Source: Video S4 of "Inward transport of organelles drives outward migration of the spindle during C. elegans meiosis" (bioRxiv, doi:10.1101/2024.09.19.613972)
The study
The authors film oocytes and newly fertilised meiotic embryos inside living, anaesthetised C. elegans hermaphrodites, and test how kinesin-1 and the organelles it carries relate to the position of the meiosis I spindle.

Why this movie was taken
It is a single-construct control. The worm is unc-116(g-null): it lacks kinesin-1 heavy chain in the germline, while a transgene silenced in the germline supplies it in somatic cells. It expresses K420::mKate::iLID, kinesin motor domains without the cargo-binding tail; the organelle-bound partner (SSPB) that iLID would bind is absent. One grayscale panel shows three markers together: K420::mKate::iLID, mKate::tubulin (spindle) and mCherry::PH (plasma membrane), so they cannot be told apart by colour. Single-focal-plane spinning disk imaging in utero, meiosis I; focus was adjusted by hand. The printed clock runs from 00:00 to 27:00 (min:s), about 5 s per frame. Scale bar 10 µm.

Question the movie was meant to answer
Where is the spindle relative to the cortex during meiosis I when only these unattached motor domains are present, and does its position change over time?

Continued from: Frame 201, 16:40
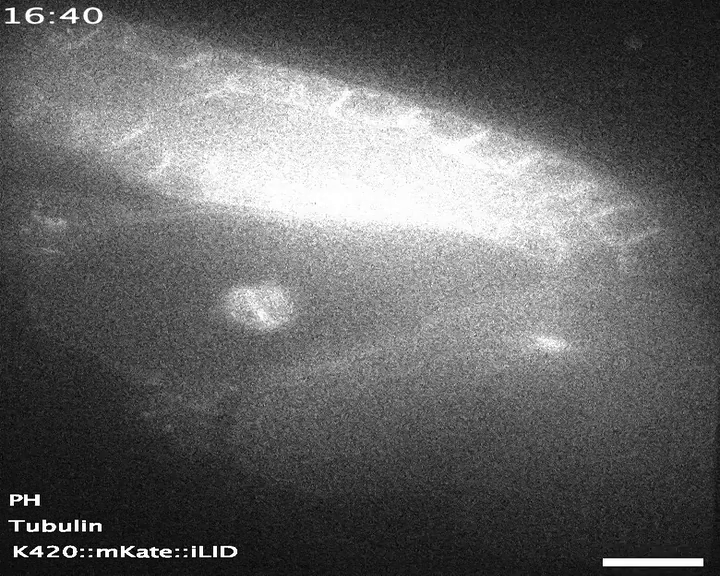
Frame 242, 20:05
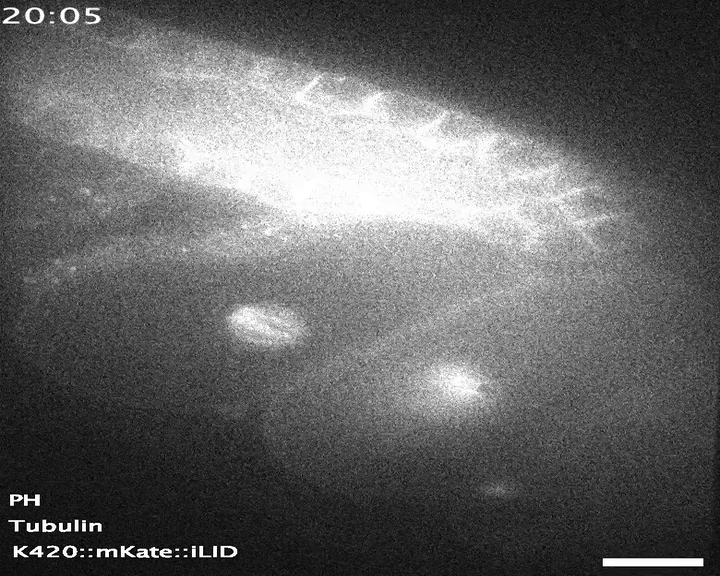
The newly ovulated oocyte has organised its microtubules into a probably bipolar meiosis I spindle, still deep in the cytoplasm. The rounded tubulin/K420 mass elongates by 17:50, and by 18:55 lengthwise bundles flank dark stripes; the barrel of about 8 by 5 µm then persists to 20:05, so focus alone is unlikely to explain it. In other work, microtubules bundle alongside the bivalents, making the stripes plausible chromosome channels, though DNA is unlabelled. The spindle therefore gains order without a clear outward journey: its centre stays roughly 9 µm from the nearest PH-marked membrane, the boundary with the neighbouring body, and motor domains without organelle linkage still do not place it at the cortex.

In the neighbouring body, the streak seen at 16:40 moves some 10 µm nearer that cell's rounded end by about 18:55, then slows and becomes a bright focus with a halo. This is probably centrosomal asters in an older embryo, during pronuclear movement or early mitosis, making my polar-body suggestion less likely; changing focus could add to the brightening.

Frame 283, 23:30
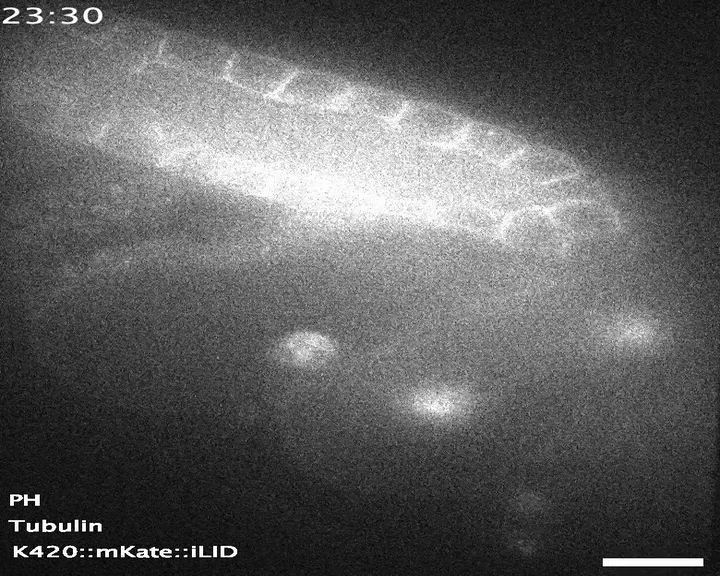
The meiosis I spindle is shortening, while the older embryo beside it goes through mitosis. The spindle shrinks gradually from about 8 µm long at 20:05 to 5–6 µm by 22:55, keeping some striped bundles. In other work, spindles shorten as APC/C activation brings on anaphase (PMC13692239), so this is probably the approach to anaphase, though tilting could foreshorten it. No chromosome separation can be seen.

The spindle holds still until about 22:20. It then shifts roughly 3–4 µm toward the boundary with the neighbouring embryo, mostly after 22:55, bringing its centre from about 7–8 µm to 5–6 µm from that membrane. This could be the start of the late, dynein-dependent cortical movement that other work describes at spindle shortening in some embryos lacking kinesin-1 (PMC13692239), but the plane also changes, so it needs to persist.

The neighbour's single focus becomes two by 20:40, about 9 µm apart, and they separate steadily to about 22 µm. This fits centrosomal poles of a mitotic spindle elongating into anaphase, strengthening the aster reading. The poles trade brightness, probably through focus, and no furrow is visible.

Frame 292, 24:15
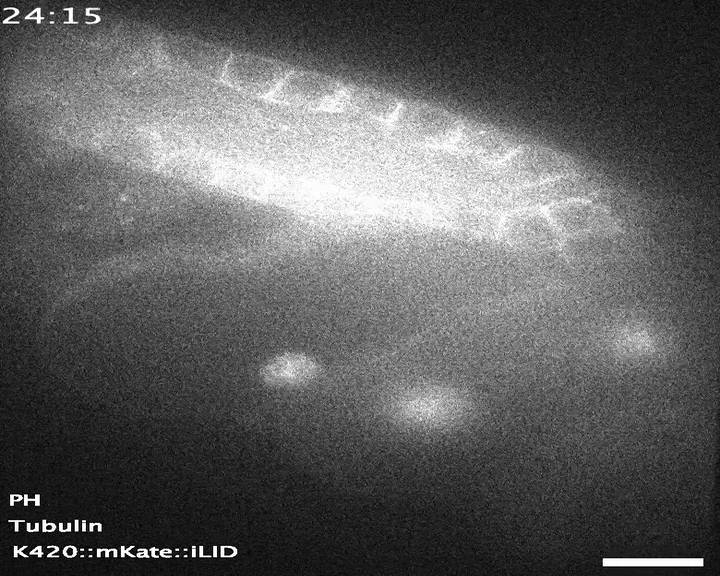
The meiosis I spindle keeps approaching the boundary it shares with the older embryo, but has not clearly reached the cortex. It travels about 3 µm in 45 s, sideways past the embryo's rounded end as well as toward it, while the germ cells, the embryo's poles and the faint PH-marked rear margin move less. Whole-field drift therefore cannot account for it, though local displacement of the oocyte's cytoplasm could. The spindle's centre narrows its distance to the membrane from 5–6 µm at 23:30 to about 4 µm, so its near edge is only 1–2 µm away. The outward shift has therefore persisted, which favours late dynein-driven positioning, although dynein is not reported here.

The spindle stays 5–6 µm long and becomes slightly slimmer, with brighter tubulin/K420 bundles near its middle. Tighter bundling before anaphase would fit, but so would a small tilt. No chromosome separation or perpendicular rotation is evident.

The embryo's poles remain about 23 µm apart, so their separation has probably levelled off; their fluctuating brightness is likely focus, and no furrow is visible.

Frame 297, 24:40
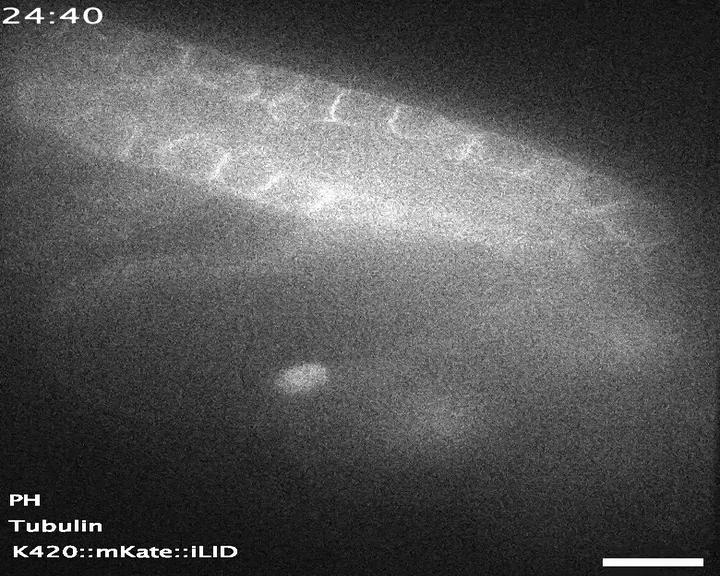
The meiosis I spindle keeps creeping toward the older embryo's side of the oocyte and begins to turn. It drifts about 1.5 µm in 25 s, in small steps directed almost straight at the shared boundary. That membrane fades from view, so the last gap, already only a few micrometres from the spindle's centre, cannot be measured here. Its distance from the embryo's nearer pole barely falls, staying about 15 µm, but that pole is blurring and is a poor reference. Dynein-driven movement is still possible, but displacement of both cells could contribute.

The spindle's long axis tilts by perhaps 15–20° from 24:20 onward. In other work, rotation to stand perpendicular to the cortex accompanies anaphase onset, but this tilt is small and leaves the axis nearly parallel to the last traceable stretch of boundary. The tubulin/K420 mass is smoother and about 5 µm long, with no chromosome separation visible.

The embryo's poles dim sharply as the germ-cell pattern changes, so they have probably left focus rather than disassembled.

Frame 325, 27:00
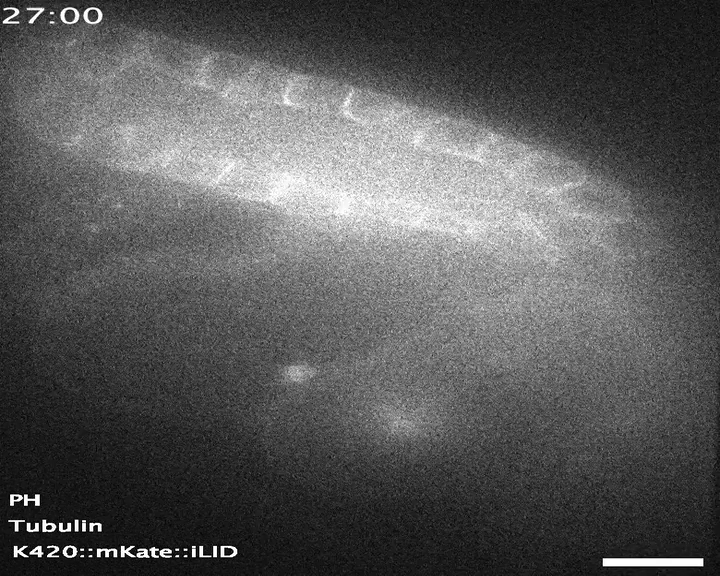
The meiosis I spindle reaches the oocyte's edge facing the older embryo and shortens further, as expected around anaphase I. From about 25:45 the faint rounded edge of the embryo can be traced to either side of the spindle and runs up to it, so the spindle's side abuts the shared boundary; its centre is only about 2 µm away, and it stays there to 27:00. The spindle is nearly 5 µm long and slim at 25:25, then shrinks to 3–4 µm by 27:00. In other work, APC/C-driven shortening comes with dynein recruitment, rotation and, in some embryos lacking kinesin-1, late movement to the cortex (PMC13692239). The spindle also dims at the end, so tilt or defocus could contribute. Chromosome separation is not visible, and its axis stays nearly parallel to the boundary rather than perpendicular.

The embryo's nearer pole sharpens again, confirming it had only left focus. It stays 12–13 µm from the spindle, and after 25:50 both shift together past the germ cells, so movement in the final minute is displacement of whole cells with the spindle holding its place at the boundary.

Unattached K420 motor domains thus accompanied prolonged central positioning; the late approach is probably dynein-driven.

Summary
The C. elegans oocyte builds its meiosis I spindle without centrosomes and normally places it at the cortex, so that anaphase can expel a small polar body. At 00:00 the leading oocyte is unovulated, with an intact nucleus deep in its cytoplasm. At about 06:30–06:50 the nucleus loses its rim and stops excluding tubulin/K420, so its envelope has probably broken down. The former nuclear space then becomes brighter than the cytoplasm, about 10% by 07:25, and the first filaments appear there at 08:20–09:00. By 10:10 a round microtubule cage about 9 µm across fills it, and by 15:00 this has drawn together into a dense, multi-armed mass.

Meanwhile the oocyte is pinched apart from its neighbour (11:15–12:35). Its rear is pushed proximally at 15:35–16:35, probably by spermathecal contraction, and the spindle is carried along. A striped, probably bipolar barrel forms by 18:55 and persists to 20:05. It shortens from about 8 to 3–4 µm by 27:00, as expected around anaphase, while moving to the boundary with the older embryo. Neither chromosome separation nor polar body formation is seen. The older embryo's single focus becomes two, which move apart, probably as mitotic poles.

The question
Largely answered for this worm. With only unattached K420 motor domains, the spindle assembles where the nucleus broke down and stays deep in the cytoplasm, close to the middle of the cell at 15:00. Its centre is roughly 11–13 µm from the nearest in-plane membrane until 16:35 and 9–10 µm until 20:05 (10:10, 15:00, 16:40 and 20:05 show this best). These distances allow for the image being stretched along the oocyte row and are approximate. Large displacements in that period are shared with the oocyte or the field.

Its position does change later. From about 22:20 the distance from its centre to the boundary with the older embryo falls from 7–8 µm to about 4 µm by 24:05, and from about 25:45 to 27:00 the spindle's side abuts that boundary. The membrane is faint, so a small remaining gap cannot be excluded, and one focal plane cannot exclude closer membrane above or below. One worm cannot show how often this happens or what organelle linkage would restore.

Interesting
1. The late movement overlaps spindle shortening. In other work, dynein moves the spindle to the cortex at shortening in some embryos lacking kinesin-1, while perfectly centred ones often stay put (PMC13692239). I am fairly confident of the movement but not of its cause, because dynein and chromosomes are unlabelled and tilt could mimic part of the shortening. Volumetric imaging with labelled chromosomes and membrane, with and without dynein or APC/C depletion, would test it.

2. The spindle stays about 22–23 µm from the oocyte's rear end, near mid-cell, while the cell is expelled. The cytoplasm may hold it mechanically even without a cortical attachment. I am fairly confident that it travels with the cell, but not of the cause. Tracking yolk granules alongside the spindle, then depolymerising microtubules or actin, would separate passive carriage from tethering.

3. Tubulin/K420 signal in the nuclear space overtakes the cytoplasm before any filaments are seen, as soluble tubulin does in other work (PMC11222656). The place where the nucleus breaks down may therefore set where the spindle forms, so a central nucleus gives a central spindle. I am moderately confident, since tubulin and K420 share one channel. Separate tags, with nocodazole and with kinesin-1-positive controls, would test it.

